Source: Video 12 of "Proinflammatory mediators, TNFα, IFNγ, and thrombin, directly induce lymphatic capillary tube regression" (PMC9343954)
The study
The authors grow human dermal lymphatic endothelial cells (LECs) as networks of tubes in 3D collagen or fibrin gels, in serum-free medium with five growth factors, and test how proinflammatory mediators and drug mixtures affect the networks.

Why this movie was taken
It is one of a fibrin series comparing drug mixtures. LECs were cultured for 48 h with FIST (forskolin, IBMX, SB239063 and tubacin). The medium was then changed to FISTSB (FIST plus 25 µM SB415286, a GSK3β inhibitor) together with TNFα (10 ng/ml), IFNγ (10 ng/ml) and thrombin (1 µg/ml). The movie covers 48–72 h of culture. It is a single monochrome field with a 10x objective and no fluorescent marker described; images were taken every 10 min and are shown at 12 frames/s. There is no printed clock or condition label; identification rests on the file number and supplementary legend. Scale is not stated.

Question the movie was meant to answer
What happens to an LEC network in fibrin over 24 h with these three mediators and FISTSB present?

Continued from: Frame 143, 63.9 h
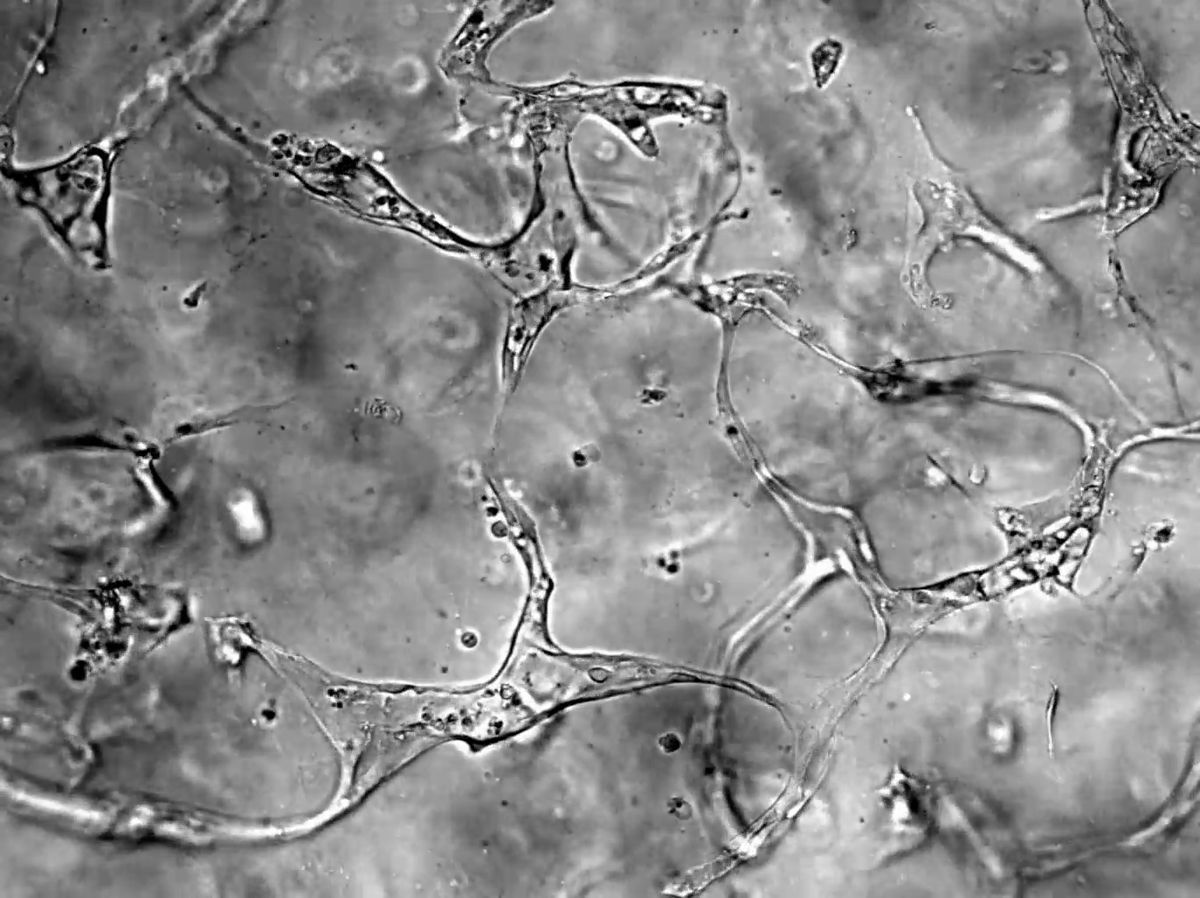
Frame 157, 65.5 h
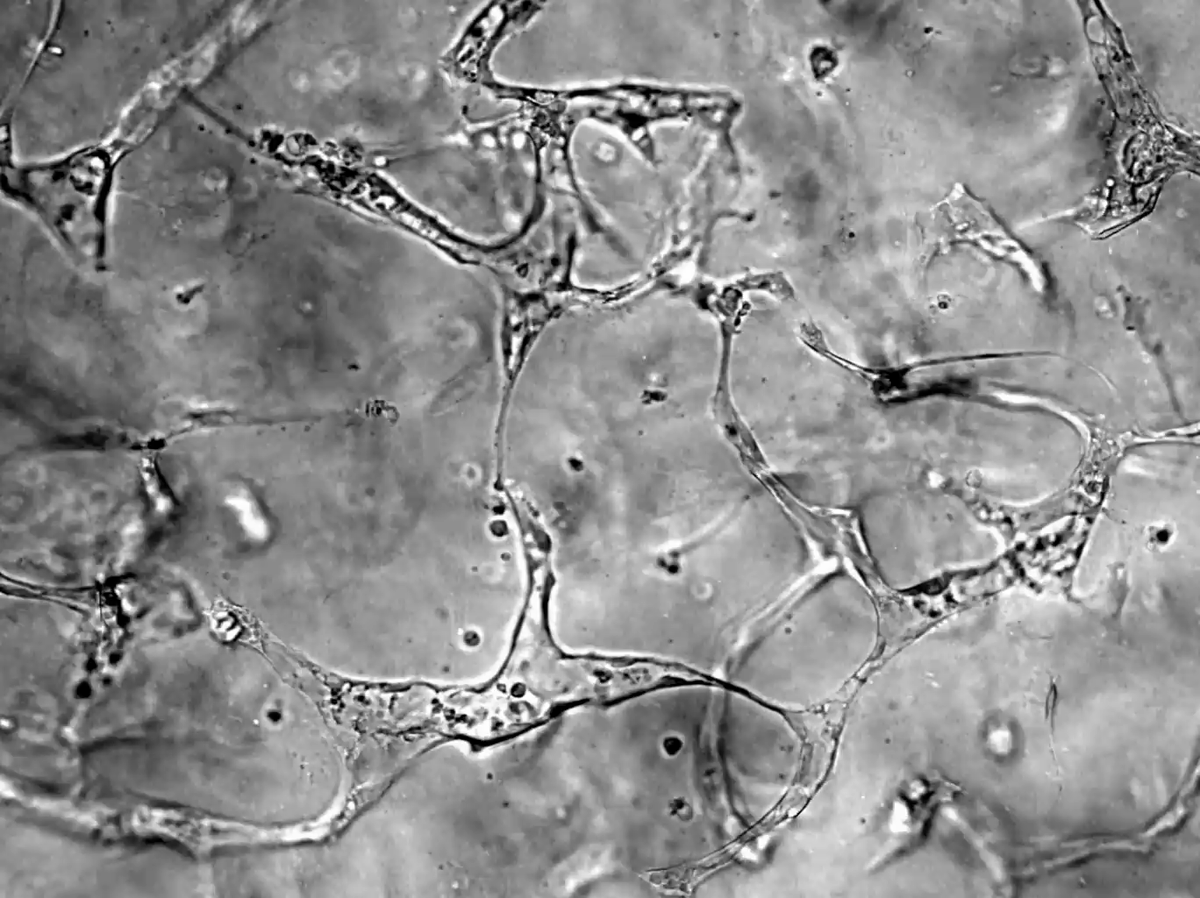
The LEC network loses two links on its right side while rebuilding the central-to-lower connection. The strand from the bridge cell to its right-hand neighbour parts at about 64.4 h, and its freed end recoils into a frayed tip. This undoes the repair followed since 53.0 h and leaves the right-hand network without that direct tie to the central plexus. The far-right link made by 63.6 h breaks at its upper end by about 65.1 h, leaving an elongated cell on the lower side, so it did not mature. The forked, tall right-hand strand nearby pulls down its long upper arm until only a short point remains. Actomyosin tension exceeding junctional or fibrin grip would explain all three.

Meanwhile, the central-to-lower thread thickens from about 65.1 h into a continuous thin strand, probably as cytoplasm re-enters it from both ends. The cell coming away from the left node stretches a long, fine process along the old bridge route, still joined to the node by a curved thread. Protrusion therefore persists, but the right-hand node loses most of its clear compartments and grows ragged and vesicle-rich, which weakens the lumen interpretation and could be stress or remodelling.

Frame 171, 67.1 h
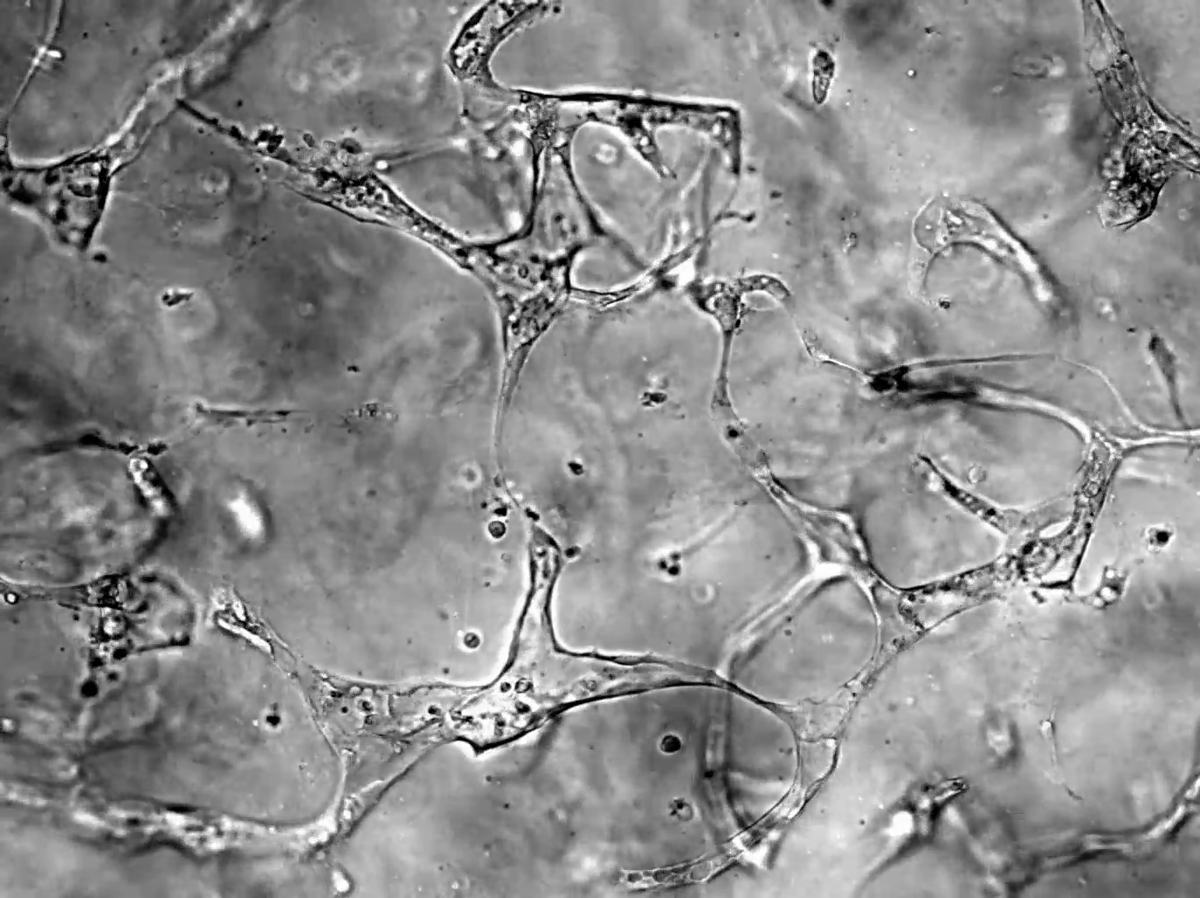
The LEC network mends its right-hand bridge while the central-to-lower link fails again. The freed end of the right-hand strand and the arm of the bridge cell draw close, and by about 66.6 h a fine thread spans the break of 64.4 h, so protrusion is still active.

Below the central plexus, the lower finger retracts from its thread and leaves beads of cytoplasm, so the link that thickened at 65.3 h did not stabilise. The upper-right tube withdraws its process that pointed toward the forked strand, and compacts. The cell leaving the left node loses its last thread to the node and now lies free in the gap as a short spindle. Contractile pull against weak fibrin anchorage would fit all three. On the far right, the elongated cell released earlier shortens into a compact body.

The ragged right-hand node slims, and its inward process thickens into a narrow finger studded with dark bodies. The small oval clear space along its inner edge, present since 51.7 h, is unchanged while the node's other compartments have come and gone; it could be a stable lumen or merely a hole between cells. This favours remodelling over dying there.

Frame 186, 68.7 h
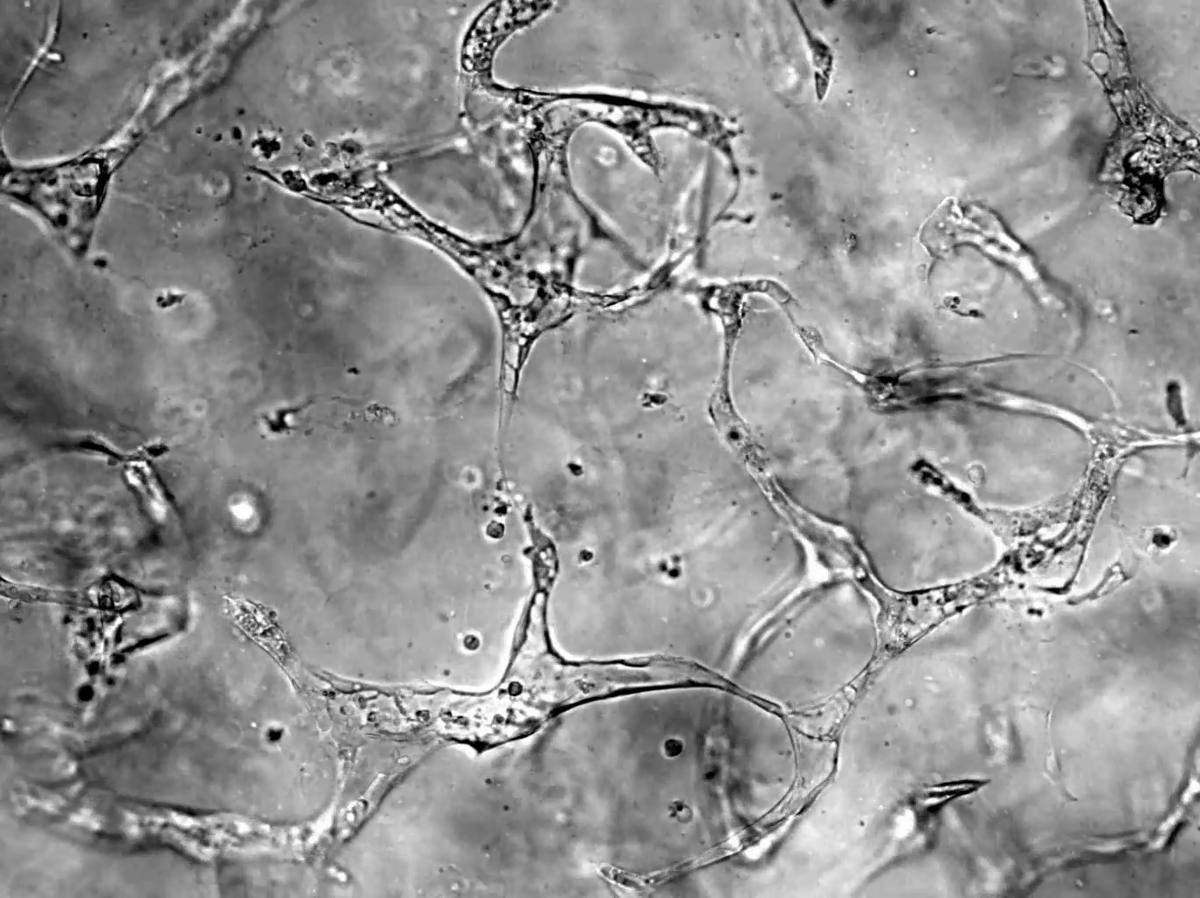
The LEC network consolidates its right-hand bridge while its upper-left connection tears. The fine thread spanning the earlier break fills with vesicle-rich cytoplasm from about 68.0 h and becomes a cellular strand by 68.7 h, and the bridge cell's strand down to the lower plexus thickens too. Cells are probably spreading along existing threads, as in earlier repairs.

Between 67.6 and 68.0 h, the central plexus's arm lets go of the upper-left strand and recoils, undoing the repair of 63.9 h. Contractile tension probably broke a weak contact. The dark beads that lay alongside the arm before the break stay behind in the fibrin, so they are already separate from it, probably shed blebs or remains of a dying cell. Central-to-lower contact also weakens as cytoplasm draws back up the thread.

The right-hand node's finger darkens and becomes knobbly, and the upper-right tube's tip compacts, so local stress is plausible. The cell released from the left node moves toward the central plexus and then contracts by 68.7 h, so it is alive and motile. The main framework still holds.

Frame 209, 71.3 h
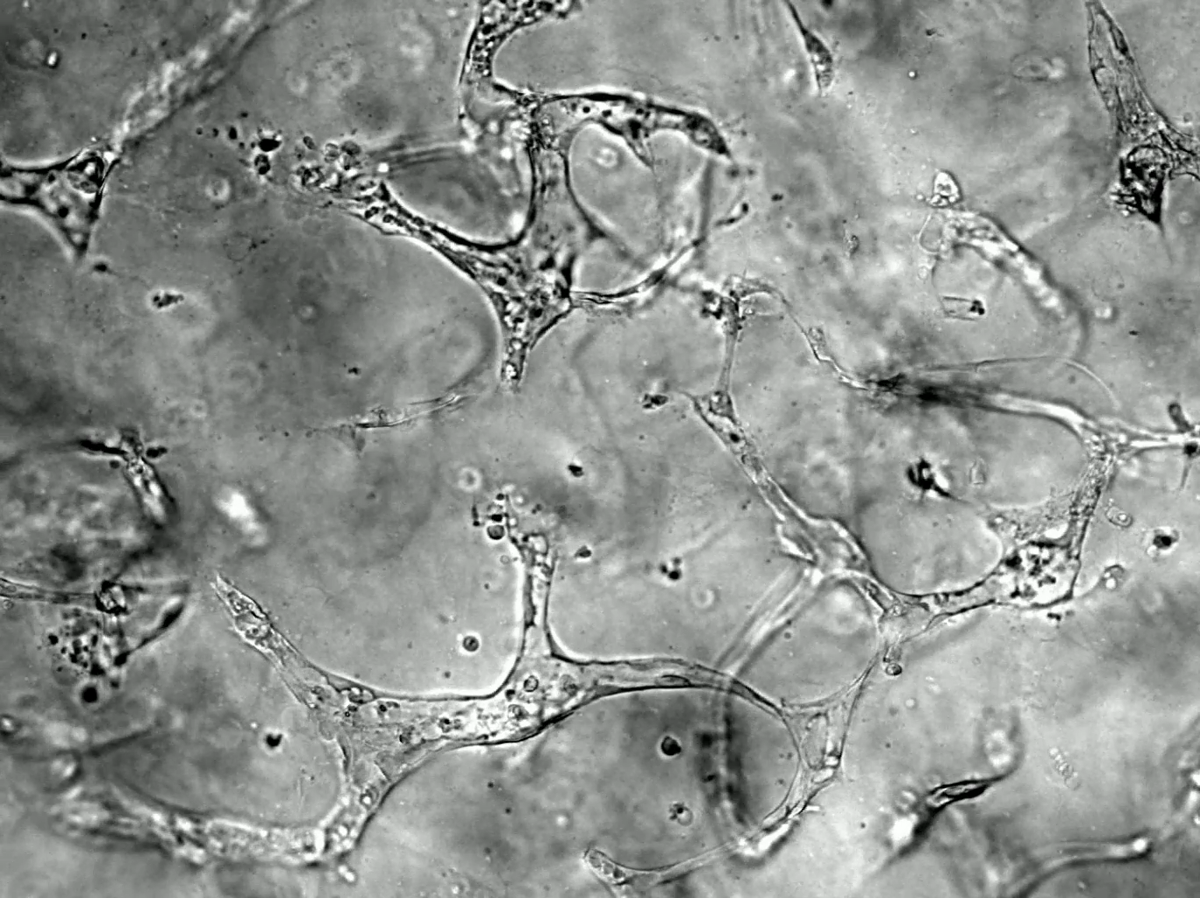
The LEC network now loses more contacts than it makes, with cells drawing cytoplasm out of the slender links around the central plexus. The central-to-lower thread fades and is gone by about 70.4 h, leaving a blunt stub above and a beaded finger below. From about 70.0 h the bridge cell's right-hand and downward strands both thin to threads, so the consolidation I reported at 68.7 h was temporary. Contractile pull against weak anchorage still fits.

Some ends also break down. By about 69.3–69.7 h the right-hand node's dark finger comes away and compacts, perhaps dying, while the node contracts into a vesicle-rich cluster. From about 70.2 h the upper end of the tall right-hand strand blebs, pushing out a large round bleb by 70.7 h. Round blebs or vesicles also appear along nearby margins and on the plexus's left arm, suggesting stress.

Motility survives: the cell that left the left node elongates toward the plexus's stub, without clear contact. The lower plexus closes a triangular gap between its cells, making a broader strand. The thicker tubes persist, so pruning remains selective.

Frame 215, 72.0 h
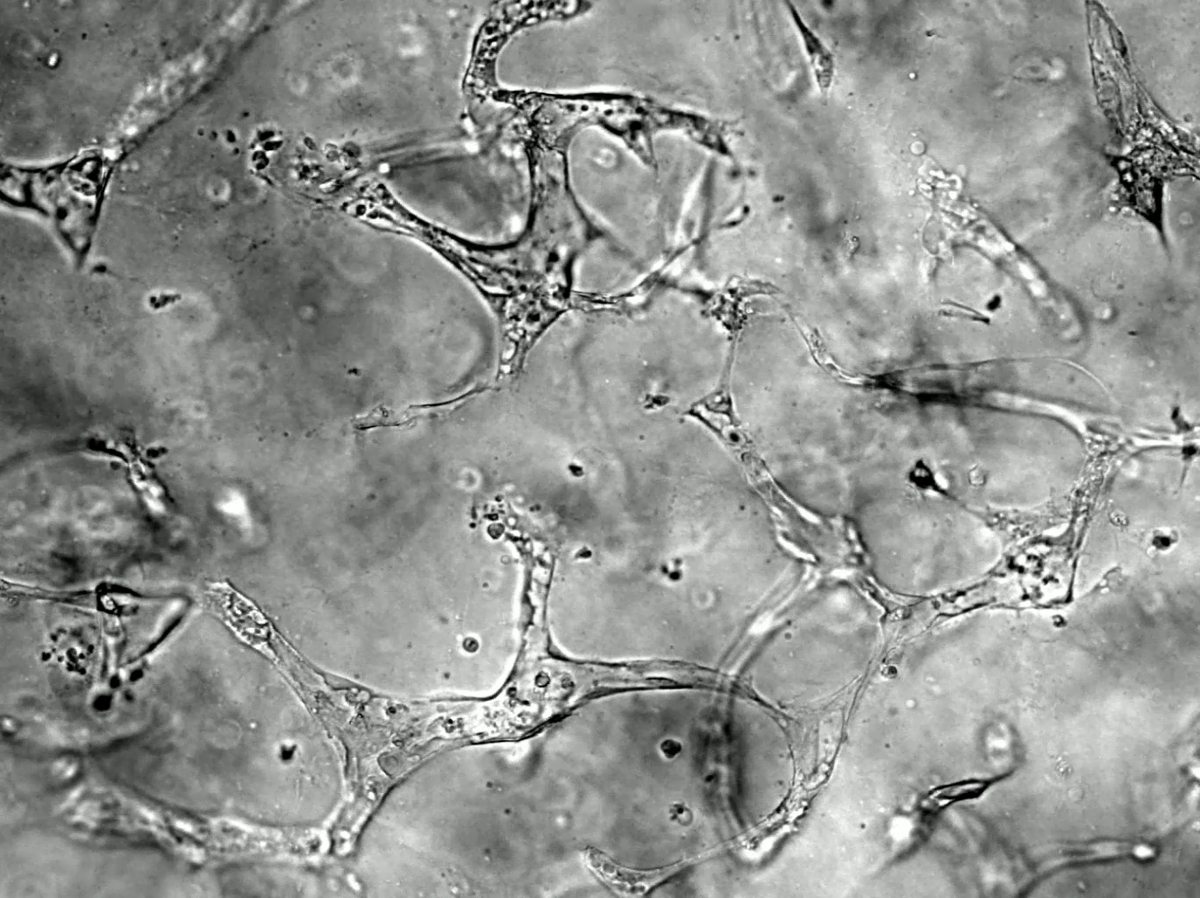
The LEC network ends the 24 h still regressing at its weak links but able to make new ones. The small cell that left the left node completes its approach: its process thickens and by 71.8–72.0 h appears continuous with the central plexus's lower stub. The lower-left cluster also seems to touch the lower plexus's pointed tip, closing their narrow gap, though a stable junction is unproven. Rac/Cdc42-driven protrusion therefore probably still works.

The bridge cell meanwhile draws cytoplasm into a compact, vesicle-rich cluster, clearest from about 71.7 h, leaving its downward strand a fine thread. Contraction fits, with stress or early death possible. The tall right-hand strand's upper end breaks into a chain of blebs.

Across the movie, the thicker multicellular tubes mostly survive TNFα, IFNγ and thrombin, while slender connections repeatedly break and reform, leaving a more fragmented network with local cell death. In the matching fibrin field given FIST and the same mediators but no SB415286, most of the network has broken into clusters of rounded bodies by this time. Persistence here therefore fits protection by the added GSK3β inhibitor, though each condition is a single field.

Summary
Lymphatic endothelial cells in fibrin form a plexus in which protrusion and new junctions add contacts, while actomyosin tension against junctions and fibrin anchorage removes them; this mechanism is inferred. At 48 h the network was extensive and largely connected. From 48 to 52 h cells exchanged slender contacts quickly: one long link released by 50.2 h, while a failed bridge briefly regrew by 51.5 h. From 53 to 61 h cells repaired several gaps by moving cytoplasm along existing threads, and the lower plexus became a broader, smoother strand. From 61 h losses became harder to reverse. One released cell blebbed and fragmented around 61 h, probably by apoptosis; another left the left node at about 63.3 h and stayed motile. The right-hand and central-to-lower links repeatedly broke and reformed, and the tall right-hand strand pulled down its upper arm by 65.4 h. By about 70.4 h the central-to-lower link was gone, with blebs or vesicles at several margins. At 72 h new contacts were still forming, and many thicker strands survived within a more fragmented, vesicle-rich network.

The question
The LEC network partly regresses but does not collapse over 24 h with TNFα, IFNγ, thrombin and FISTSB. Comparing 48.0 with 72.0 h, the central and lower plexuses lose their direct link, the upper-left loop opens and the right-hand bridge becomes tenuous, yet their main multicellular strands remain. The matching fibrin movies give this meaning. With FIST and the same mediators but no SB415286, strands turn beaded from about 57 h and most of the network is clusters of rounded bodies by 64–68 h; small dark bodies rise by about 44% between 48 and 71 h, against about 7% here and a 4% fall with FIST and no mediators. These counts are approximate. Published work on other endothelial tubes likewise reports disassembly and apoptosis with TNFα and thrombin (PMC9441561). The comparison fits protection by FISTSB. It is not proof: each condition is one field in one focal plane, the fields differ in starting density, open lumens are not shown, and the three mediators cannot be separated. Some peripheral strands also withdraw in the FIST field without mediators, so the slender-link turnover need not be inflammatory.

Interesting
First, cells repeatedly repair gaps along the path of an earlier thread (57.3–59.2, 66.6–68.7 h), and the cell that left the left node finally reaches the central plexus along the bridge route lost at 53 h. Retraction fibres, basement membrane or aligned fibrin may guide them. I am fairly confident of the reuse, not of the track's nature; imaging membrane, laminin and labelled fibrin, then cutting threads by laser, would test it.

Second, clear compartments enlarge and then vanish, notably in the isolated clear-space cell (48–55 h) and the right-hand node (57.6–65.5 h), whereas one oval space in that node persists from 51.7 to at least 67 h. The transient ones could be failed lumen formation, macropinocytosis or stress vacuolation; the lasting one could be a lumen or a hole between cells. The changes are clear and their meaning is uncertain; dextran uptake, LC3 and lysosome reporters, and confocal sections would distinguish these.

Third, slender links fail while multicellular strands broaden and smooth. Thick strands may share tension over more junctions, or cells may be moving into them from lost branches. Confidence is moderate, given focus drift; VE-cadherin and nuclear tracking, laser ablation and ROCK inhibition would test this.

